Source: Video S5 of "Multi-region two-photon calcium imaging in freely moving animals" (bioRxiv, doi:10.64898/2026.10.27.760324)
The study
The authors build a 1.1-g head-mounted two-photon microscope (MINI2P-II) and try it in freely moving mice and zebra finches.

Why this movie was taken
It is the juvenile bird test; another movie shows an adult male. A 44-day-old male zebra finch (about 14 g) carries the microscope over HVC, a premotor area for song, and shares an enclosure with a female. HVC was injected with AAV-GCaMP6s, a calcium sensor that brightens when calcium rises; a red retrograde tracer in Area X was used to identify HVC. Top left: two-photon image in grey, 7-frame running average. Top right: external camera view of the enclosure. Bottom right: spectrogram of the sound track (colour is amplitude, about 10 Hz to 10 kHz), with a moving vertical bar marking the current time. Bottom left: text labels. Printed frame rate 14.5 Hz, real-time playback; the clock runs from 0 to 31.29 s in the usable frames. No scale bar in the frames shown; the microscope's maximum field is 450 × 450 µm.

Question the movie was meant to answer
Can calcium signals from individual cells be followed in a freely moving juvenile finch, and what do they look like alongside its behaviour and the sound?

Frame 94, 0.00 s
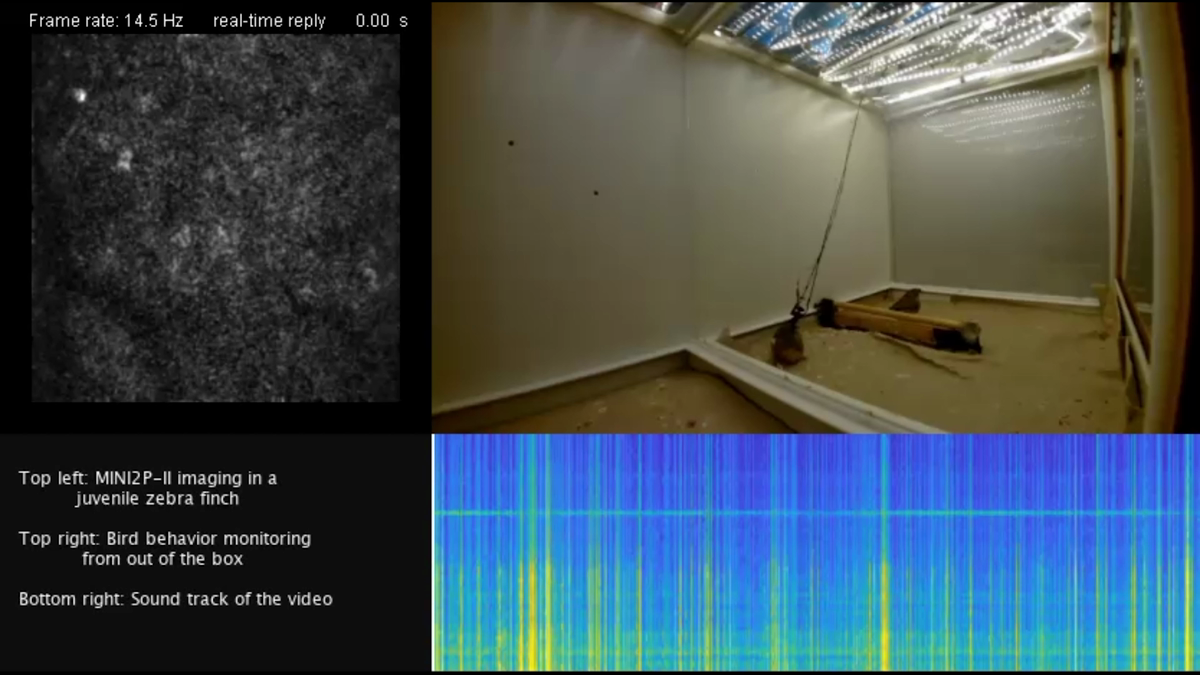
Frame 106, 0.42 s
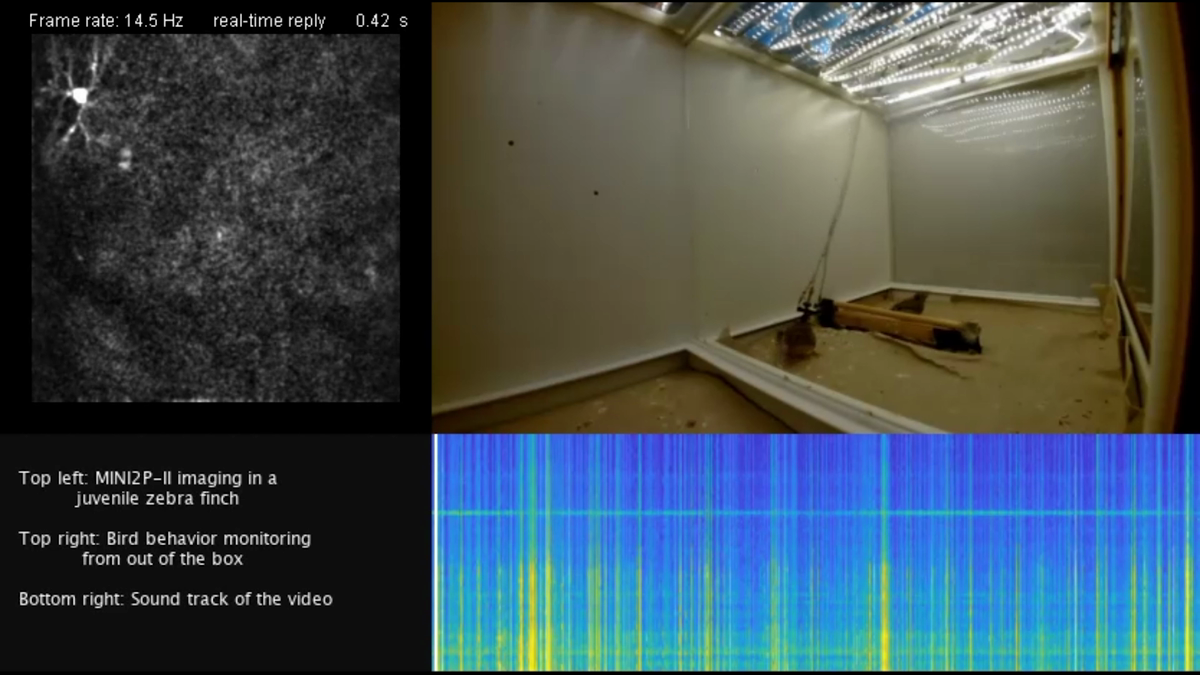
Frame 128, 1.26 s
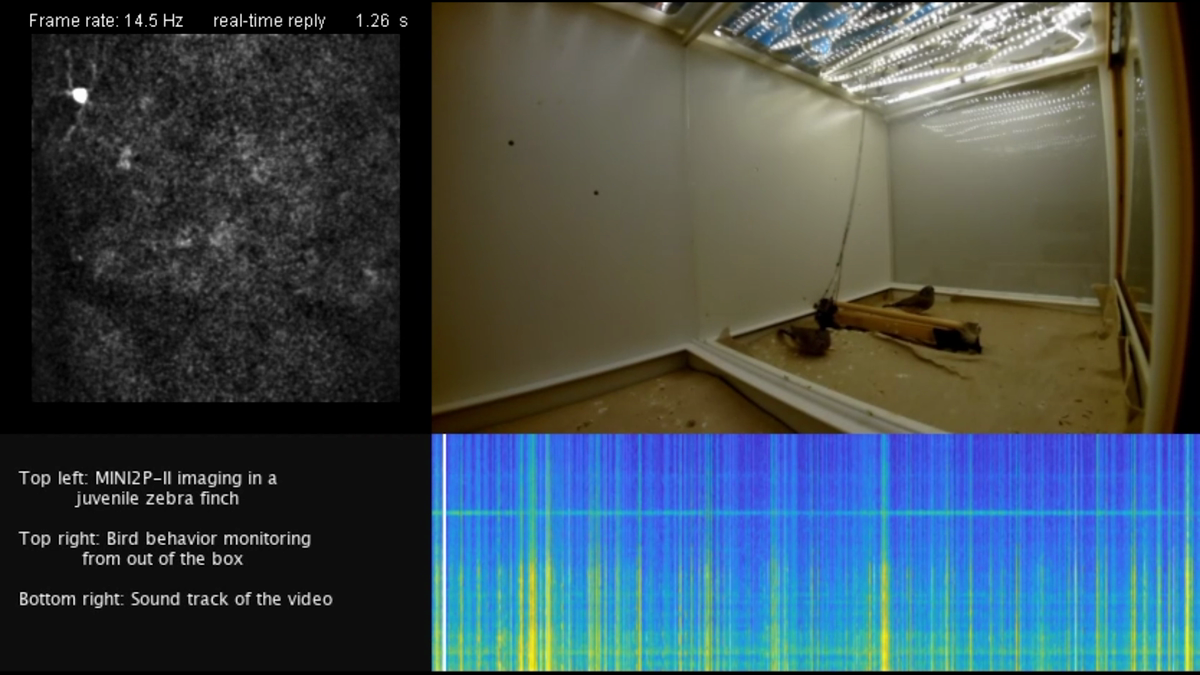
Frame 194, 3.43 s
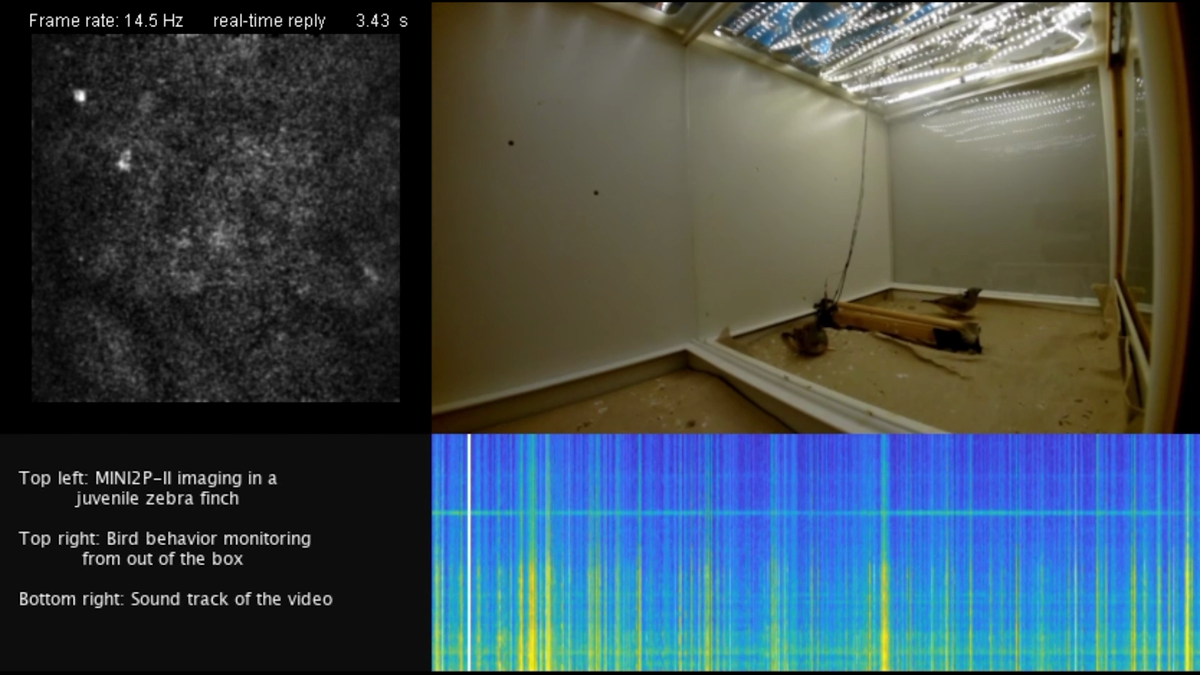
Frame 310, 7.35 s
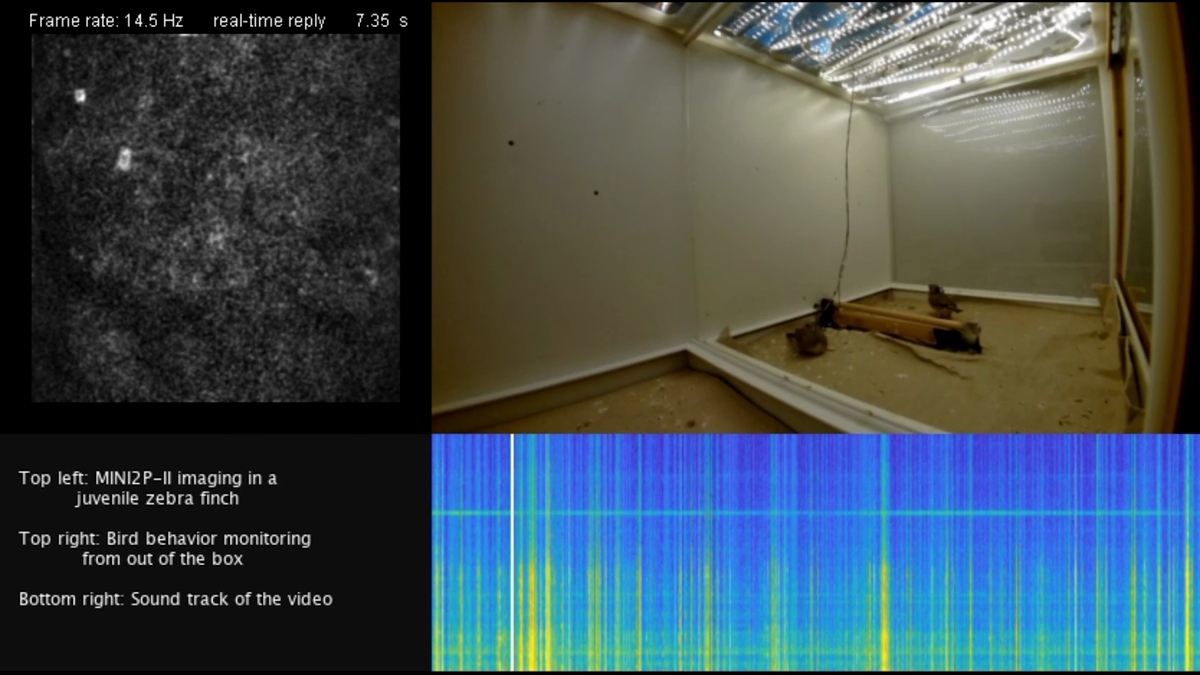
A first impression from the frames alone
A single HVC cell in a non-singing juvenile is active with nearly every bout of the bird's own movement. Seen: soma and dendrites light at about 0.4, 10.4-11.0, 14.3, 16.8, 18.9 and 22.8 s, and weakly at 25.8 s, as the male shifts, hops, leaps, lunges or turns. They stay dark during his long still periods (about 3-9.5 s and after 27 s). Most of the field and the neighbouring pair of spots do not share this timing. Established: HVC is studied mainly as a song-timing nucleus, and movement-related firing is known in the neighbouring area AId of juvenile finches. Inference: general movement, preparation or arousal may reach at least one HVC cell at the age when song sequences are forming. Cable torque, vestibular input and movement sound are alternative drivers. The cell's class, and whether it lies inside HVC proper, are not shown.

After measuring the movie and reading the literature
One song-area cell flashes when young finch moves
In a 31-second clip of one young male zebra finch, one bright nerve cell at the edge of the imaged song area gave a new flash with 8 of 10 of his larger movements and stayed dim while he was fairly still, but what drives it and whether it truly belongs to the song area are untested.

A young male zebra finch wearing a miniature microscope spends 31 s near a female. One bright multipolar neuron in the corner of the field flashes repeatedly. Does it follow his movements? The decisive tests (reference fluorophore, accelerometry, passive movement, separate audio, tracer image, further cells) cannot be run on this movie, so what follows is a correlation in one cell.

The flashes are real. Dendrites rise from about 38 to 100-124 grey levels five or six times and stay below 45 in the two quiet stretches. Registration is within 0.3 pixel, a static crescent does not follow the cell, and the soma fades over 1-1.6 s, largely after movement ends: calcium, not focus.

With fixed criteria, 8 of 10 bouts of the male's motion carry a new rise; 5 are strong, 3 weak, and 2 absent, these two while the birds cross and the measurement is unreliable. In reverse, 9 of 11 rises fall in bout windows covering 37% of the clip; no time shift matches that. The continuous correlation is 0.71-0.73, above all shifts and present in both halves and within the active period. Only 1 of 58 other bright spots is even weakly similar.

Other signals also correlate. Female motion and sound pass the same shift test, because both birds and the noise go together. In a joint fit, male motion has unique R2 0.28, female 0.03, sound 0.04, cable 0.001. The loudest sounds (8.2, 9.2 s) and the female's own moves at 2.5, 6.4 and 7.1 s leave the cell dark. Nearness to the female does not explain it, but pursuit, effort and arousal cannot be separated from movement, nor can the bird's own calls be excluded. Size of movement predicts size of flash poorly, and the hop-versus-turn idea fails at 16.7 s. The running average hides whether activity leads or follows.

Location is open. The cell lies at the anterior-left edge, outside the dense patch; hopping-activated DLN borders HVC laterally, although the surgical drawing suggests this corner is medial. The adult movie is too short as a control.

The paper reports more non-singing activity in the juvenile than in the adult, but in the passages and figures examined (Fig. 6, Fig. S6) does not align it to movement or plot this cell. Movement-modulated neurons are known in juvenile AId; HVC gives gene-expression hints without song; adult HVC-RA imaging found no responses solely to non-song head, beak or throat movement. This is a suggestive single example of a known kind, possibly in a new place.

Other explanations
1. Focus, motion or brightness artefact (3%): against, shift at most 0.3 px, static crescent r -0.12, other structures r -0.26 to 0.34, soma decay outlasting movement. No calcium-insensitive reference exists.
2. Hearing movement noise or calls, or the male's own calling (10%): for, sound r 0.39-0.45, and 0.90 in 17-23 s where sound and movement coincide; 7 of 10 sound bouts overlap a rise. Against, the loudest sounds (8.2, 9.2 s) and those at 2.6, 4.2, 6.1 s gave at most 1.25x. Own calls not excluded; call-related HVC activity is known (PMC7406282).
3. Seeing the female move (4%): for, r up to 0.46 and 6 of 10 female bouts overlap a rise, but the birds move together. Against, her hops at 2.5, 6.4, 7.1 s have no rise; unique R2 0.03.
4. Cable tug (5%): unique R2 0.001 and cable waving at 4-9 s without events; torque not measured.
5. Social arousal or pursuit (about 30%): nearness alone does not explain it (distance to female, hand-read, r +0.21, the wrong sign; movement beta stays 0.72), but pursuit and effort are inseparable from movement here.
6. Cell outside HVC (30%, compatible with the above): it is in the anterior-left corner outside the dense labelled patch; hopping-activated DLN borders HVC laterally (PMC2258151). Against: the surgery schematic appears to show a right-side window, making image-left medial; side for this bird not stated in passages read.

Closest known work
Nearest: PMC7396810 (opened at keyword passages): AId neurons in freely behaving juvenile zebra finches, with a 44-dph example, are modulated by hopping, pecking and active state. Same: species, age, single cells, non-vocal movement. Differs: AId, electrophysiology, many cells, scored behaviours. What is left as new: one cell in an HVC imaging field.
Main contrary result: PMC6592689 (opened): HVC-RA calcium imaging in adults found no neurons responding solely to presentation of the female or during non-song movements of head, beak or throat. Differs: adult, one projection class.
PMC2258151 (opened): hopping induces ZENK beside song nuclei, including DLN next to HVC; in HVC and Area X only a low trend approaching significance. Differs: gene expression, no bout timing.
PMC3112232 (opened): c-Fos induced in HVC and RA without singing after food aversion; beak/head movement and respiration proposed. Differs: learning task, no timing.
PMC7406282 (opened): call-related HVC activity; my movement keywords returned only references.
PMC9187677 (opened): juvenile locomotion relates to song learning and new HVC neurons; the passages read report no activity recording.
PMC11667989 (abstract only): juvenile HVC intracellular recordings, song-related.

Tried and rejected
Slow-kernel model put dendrites 0.4-0.5 s ahead of movement; rejected as preparation because dendrites decay in 0.3-0.8 s and plain boxed movement gives +0.07 s. Sound, female motion and cable motion as main driver: weaker. Nearness to the female: r +0.21, wrong sign (positions hand-read). Hop versus turn split: suggested by checks, but the 16.7 s hop is weak, so not claimed. Centred versus trailing average from frame noise: inconclusive. Adult movie as control: too little non-singing time. Other cells following movement: 1 of 58 spots above 0.3, 0 of 946 tiles above 0.4. Mean field brightness rises near 9.9 and 18.65 s and steps down after 11 s, unexplained; its correlation with male motion is negative (-0.27).

